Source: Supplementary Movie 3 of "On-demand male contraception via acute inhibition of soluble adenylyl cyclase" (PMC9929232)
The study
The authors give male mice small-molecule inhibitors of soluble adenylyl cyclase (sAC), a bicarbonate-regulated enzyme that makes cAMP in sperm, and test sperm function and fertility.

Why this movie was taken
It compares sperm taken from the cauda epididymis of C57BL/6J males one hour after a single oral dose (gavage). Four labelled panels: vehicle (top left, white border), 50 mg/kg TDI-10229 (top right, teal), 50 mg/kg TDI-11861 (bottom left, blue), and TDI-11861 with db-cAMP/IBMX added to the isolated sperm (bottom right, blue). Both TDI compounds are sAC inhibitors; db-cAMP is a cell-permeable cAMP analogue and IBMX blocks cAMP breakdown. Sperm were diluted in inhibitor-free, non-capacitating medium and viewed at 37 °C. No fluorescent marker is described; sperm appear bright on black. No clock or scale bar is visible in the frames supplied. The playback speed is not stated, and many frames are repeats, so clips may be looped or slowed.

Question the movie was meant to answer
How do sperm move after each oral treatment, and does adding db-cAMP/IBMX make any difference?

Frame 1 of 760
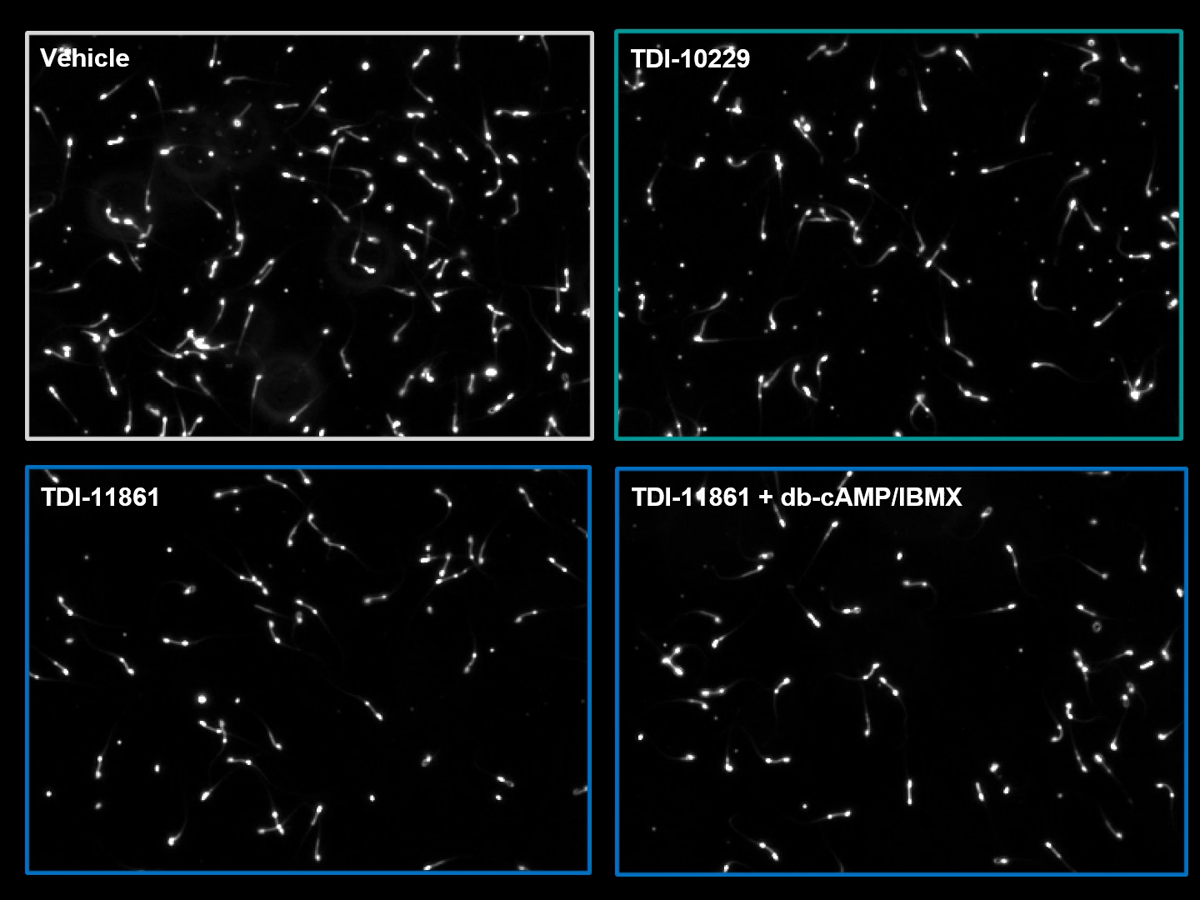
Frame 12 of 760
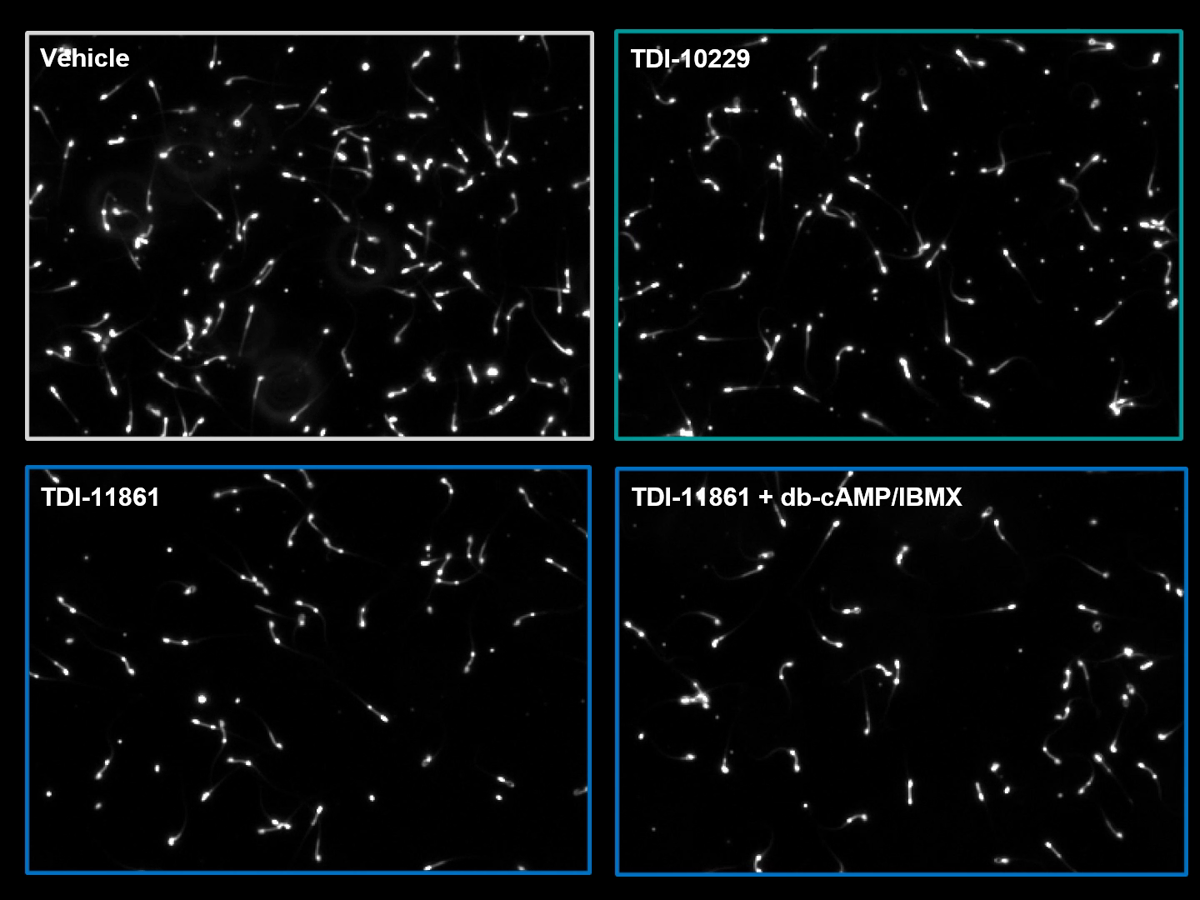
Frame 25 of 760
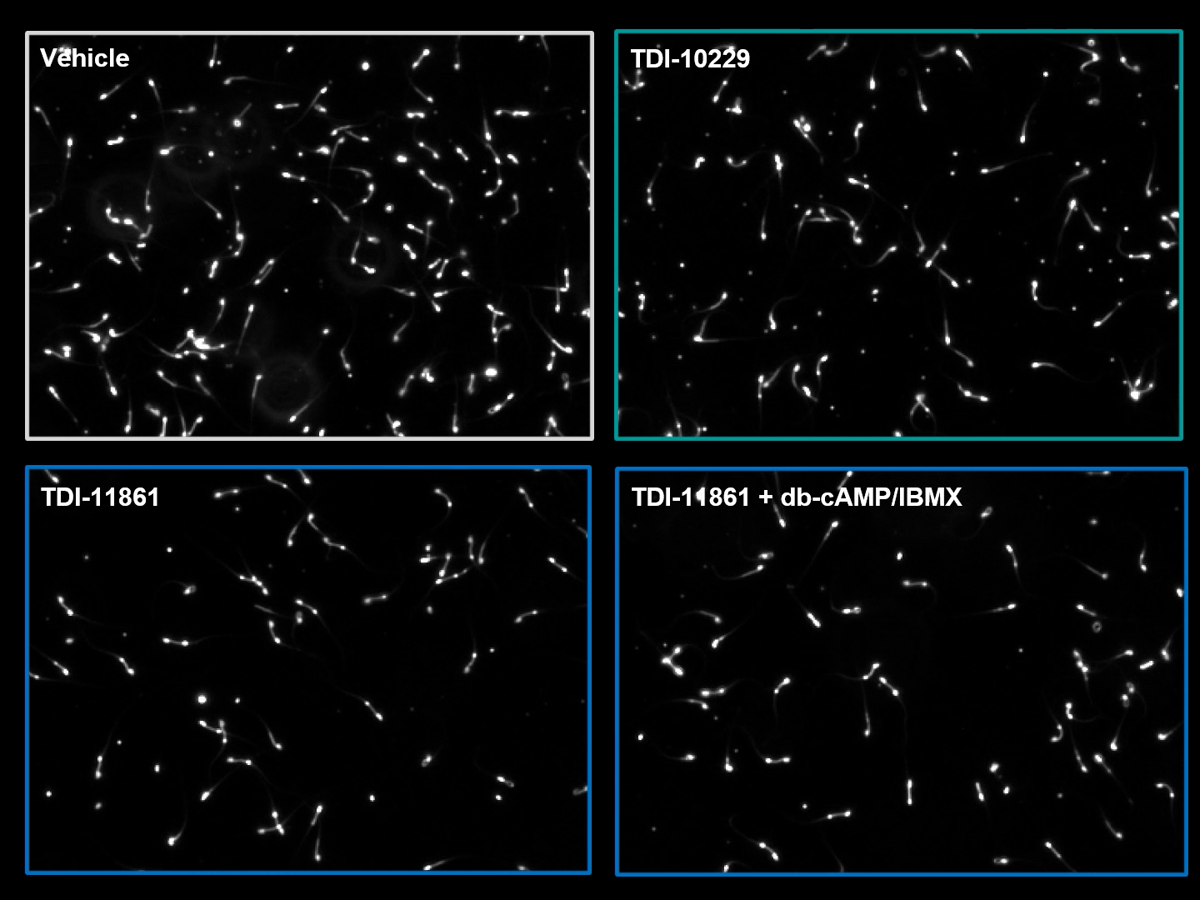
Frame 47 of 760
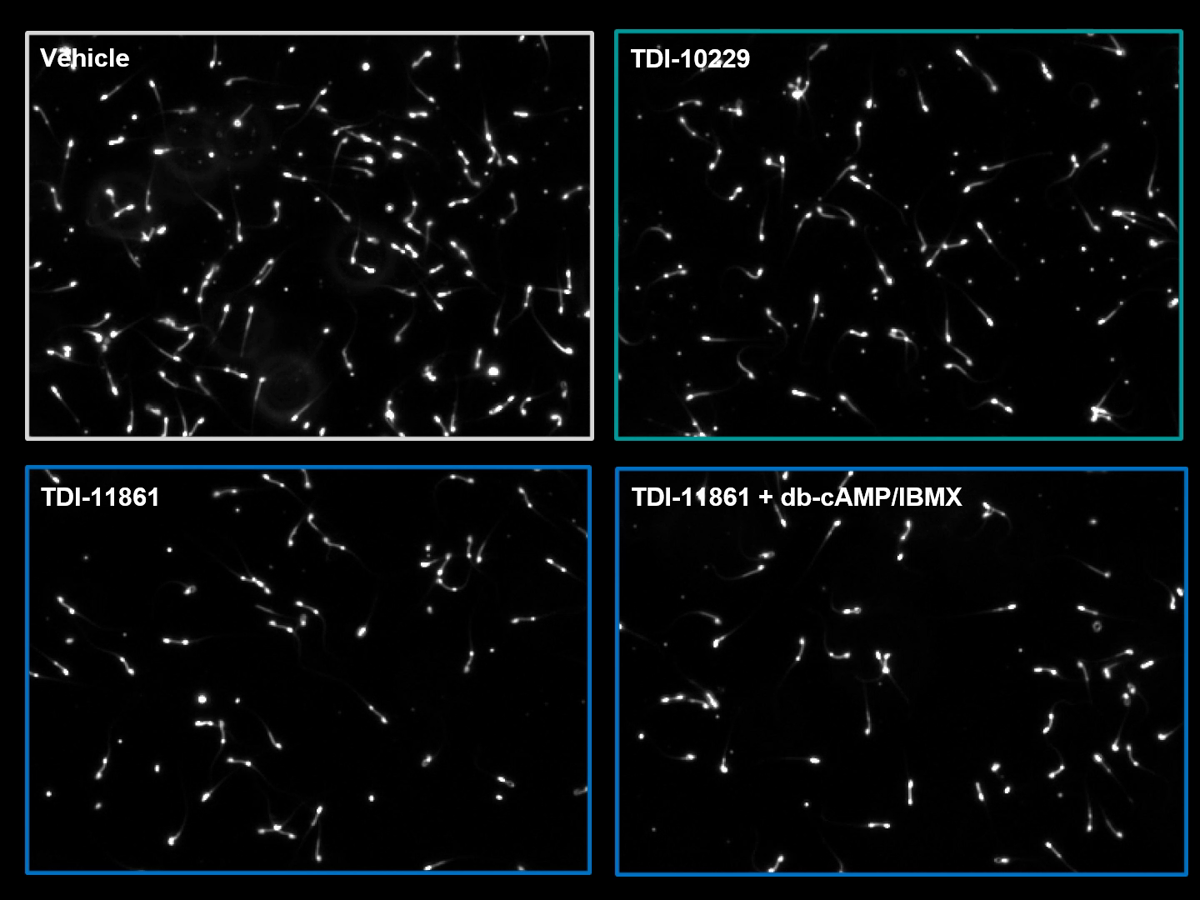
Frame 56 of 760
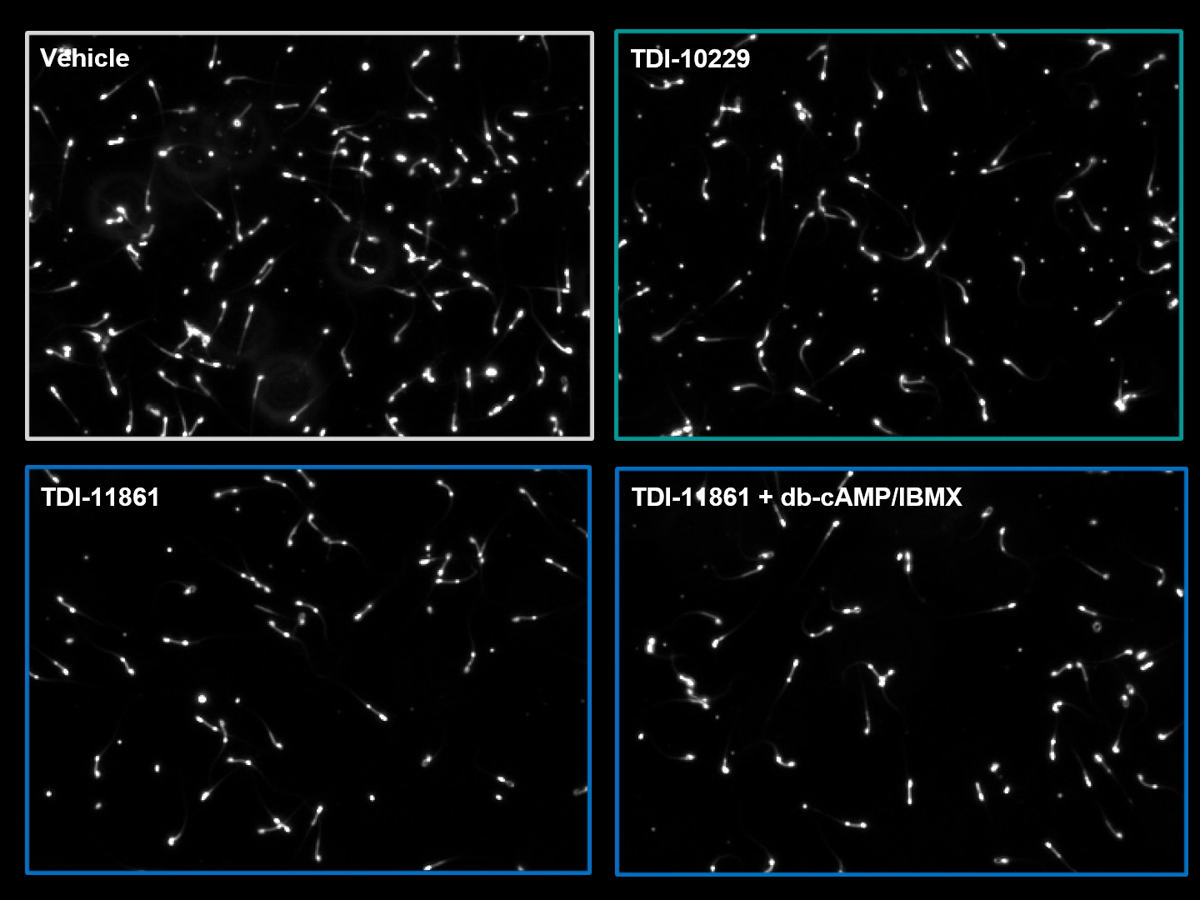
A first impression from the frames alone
Sperm from males given an sAC inhibitor move more than vehicle sperm. Seen: within one pass about two thirds of TDI-10229 sperm change place or shape, with several crossing open fluid, against about a quarter of vehicle sperm. Inhibitor leaving sAC would explain recovery up to the vehicle level, but not beyond it. Inference: the vehicle field may be a poor sample, being denser and perhaps having more stuck cells. A more interesting possibility is that sAC held off in the cauda leaves sperm with unspent ATP or an undesensitised cAMP/PKA pathway, so that they overshoot on release. The movie has one field per group and no vehicle sperm with db-cAMP/IBMX, so it cannot separate these.

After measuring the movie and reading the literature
More moving sperm after inhibitor: mostly field choice
In this clip a larger share of sperm from one TDI-10229 field (32 of 51) than from one control field (28 of 104) move, largely because the control field holds two to four times as many motionless cells; across animals the plotted gap is only about 32% versus 26%, and no higher share of moving sperm is seen in the one injected pair.

Sperm stored in the cauda epididymis swim vigorously once bicarbonate turns on soluble adenylyl cyclase (sAC). The movie shows sperm from males given a sAC inhibitor by mouth, then diluted out of the drug. The first reader saw more movement after TDI-10229 than after vehicle, and asked whether sperm overshoot when sAC is released.

First, what is missing: there is one oral field per group, looped, and no matched-density fields, matched solvent control, vehicle plus cAMP arm or Source Data. The cause cannot be tested here.

The observation holds for these two fields. In one pass 28 of 104 vehicle objects and 32 of 51 TDI-10229 objects moved. That measure also counts twitching, and gave the blocked TDI-11861 panel the same 27% as vehicle. A stricter version gave 13 of 65, 24 of 37 and 1 of 22; tracking gave 13-14%, 30-42% and 2-3%. Drift is not the cause.

The difference lies mainly in cells that do not move. Moving tracks per frame are similar, 20 against 22-26, while static tracks are 118-138 against 30-60. Crop choice inside one field would not produce so large a gap, so slide or animal is likelier.

The higher motile share is absent in the one injected pair: 60 of 112 against 85 of 147 objects, and 45-48% against 35-46% by tracks. Two results go the other way. Injected TDI-10229 movers were 18-25% faster, though this faded to 10-13% in longer tracks, and the oral trend was mostly non-significant. And digitised Fig. 3b points give p near 0.04, so a small oral difference may exist.

The paper plots the oral means, about 26% and 32%, unmarked, and calls the groups indistinguishable. TDI-10229 is near 32% by both routes; vehicle is 26% oral and 31% injected. That looks like a low oral vehicle rather than a raised drug group. Washed-out sperm show no cAMP excess, either from treated mice or in vitro. The solvent control may also be unmatched.

Overshoot after a reversible block is known for starved, refed mouse sperm (PMC6848031). I found no report after sAC inhibition.

Conclusion: the field difference is seen; ordinary recovery beside a poor vehicle field is inferred at about 80%, overshoot about 6-7%. The clip exaggerates the group data.

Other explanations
1. True overshoot on release of sAC (spared ATP or undesensitised cAMP/PKA): about 0.07. For: oral 32 vs 26%, borderline; faster movers in one i.p. field pair and a non-significant oral trend; precedent in starved-and-refed sperm. Against: motile share not raised i.p. by two measures or in Fig. 3d; cAMP after washout not above control in vivo or in vitro (the in vitro test used only 5 min of drug and plots no diluted vehicle); 24 h after TDI-11861 motility is below vehicle (residual drug). ATP, PKA and desensitisation were never measured here.
2. Solvent: Methods for the ex vivo cAMP assay give DMSO:PEG 400 1:4 as TDI-10229 control and 1:4:5 with PBS for TDI-11861; Fig. 3 describes a single 1:4:5 vehicle. Possibly unmatched; untested; about 0.06.
3. Image artefact (drift, threshold, repeats): about 0.02. Against: checks.
4. Crowding itself lowering motility: a form of the main explanation, not separable with one field per group.
The remainder is unassigned.

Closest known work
Nearest: PMC9929232 (source, opened): same experiment; plots the modest oral gap and calls the groups indistinguishable. PMC6848031 (opened in passages): mouse sperm starved until immotile then refed show more motile and more hyperactivated cells than unstarved controls. Same: overshoot after a reversible block. Differs: energy block in vitro under capacitating conditions, not sAC block in vivo. PMC11855772 (opened in passages): 8Br-cAMP/IBMX restores sAC-null sperm to the wild-type extent; no match for TDI-10229. PMC9554468 (opened in passages): TDI-10229 residence about 25 s; no motility overshoot in passages read. The 2021 papers introducing TDI-10229 were not found in open search. Left as new: nothing established; only the unproven possibility of a small gain after oral TDI-10229.

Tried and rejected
Treating frames 1-94 as repeated samples: rejected, same pass. Object persistence alone: rejected as sole measure, TDI-11861 scores like vehicle (0.27), so stricter objects and tracks were added. Drift and threshold: rejected. Crop choice within one field: too narrow to explain the gap alone. Speed as a robust difference: not settled, depends on track length. Searches for rebound motility after sAC or PKA inhibitor removal found no direct report.

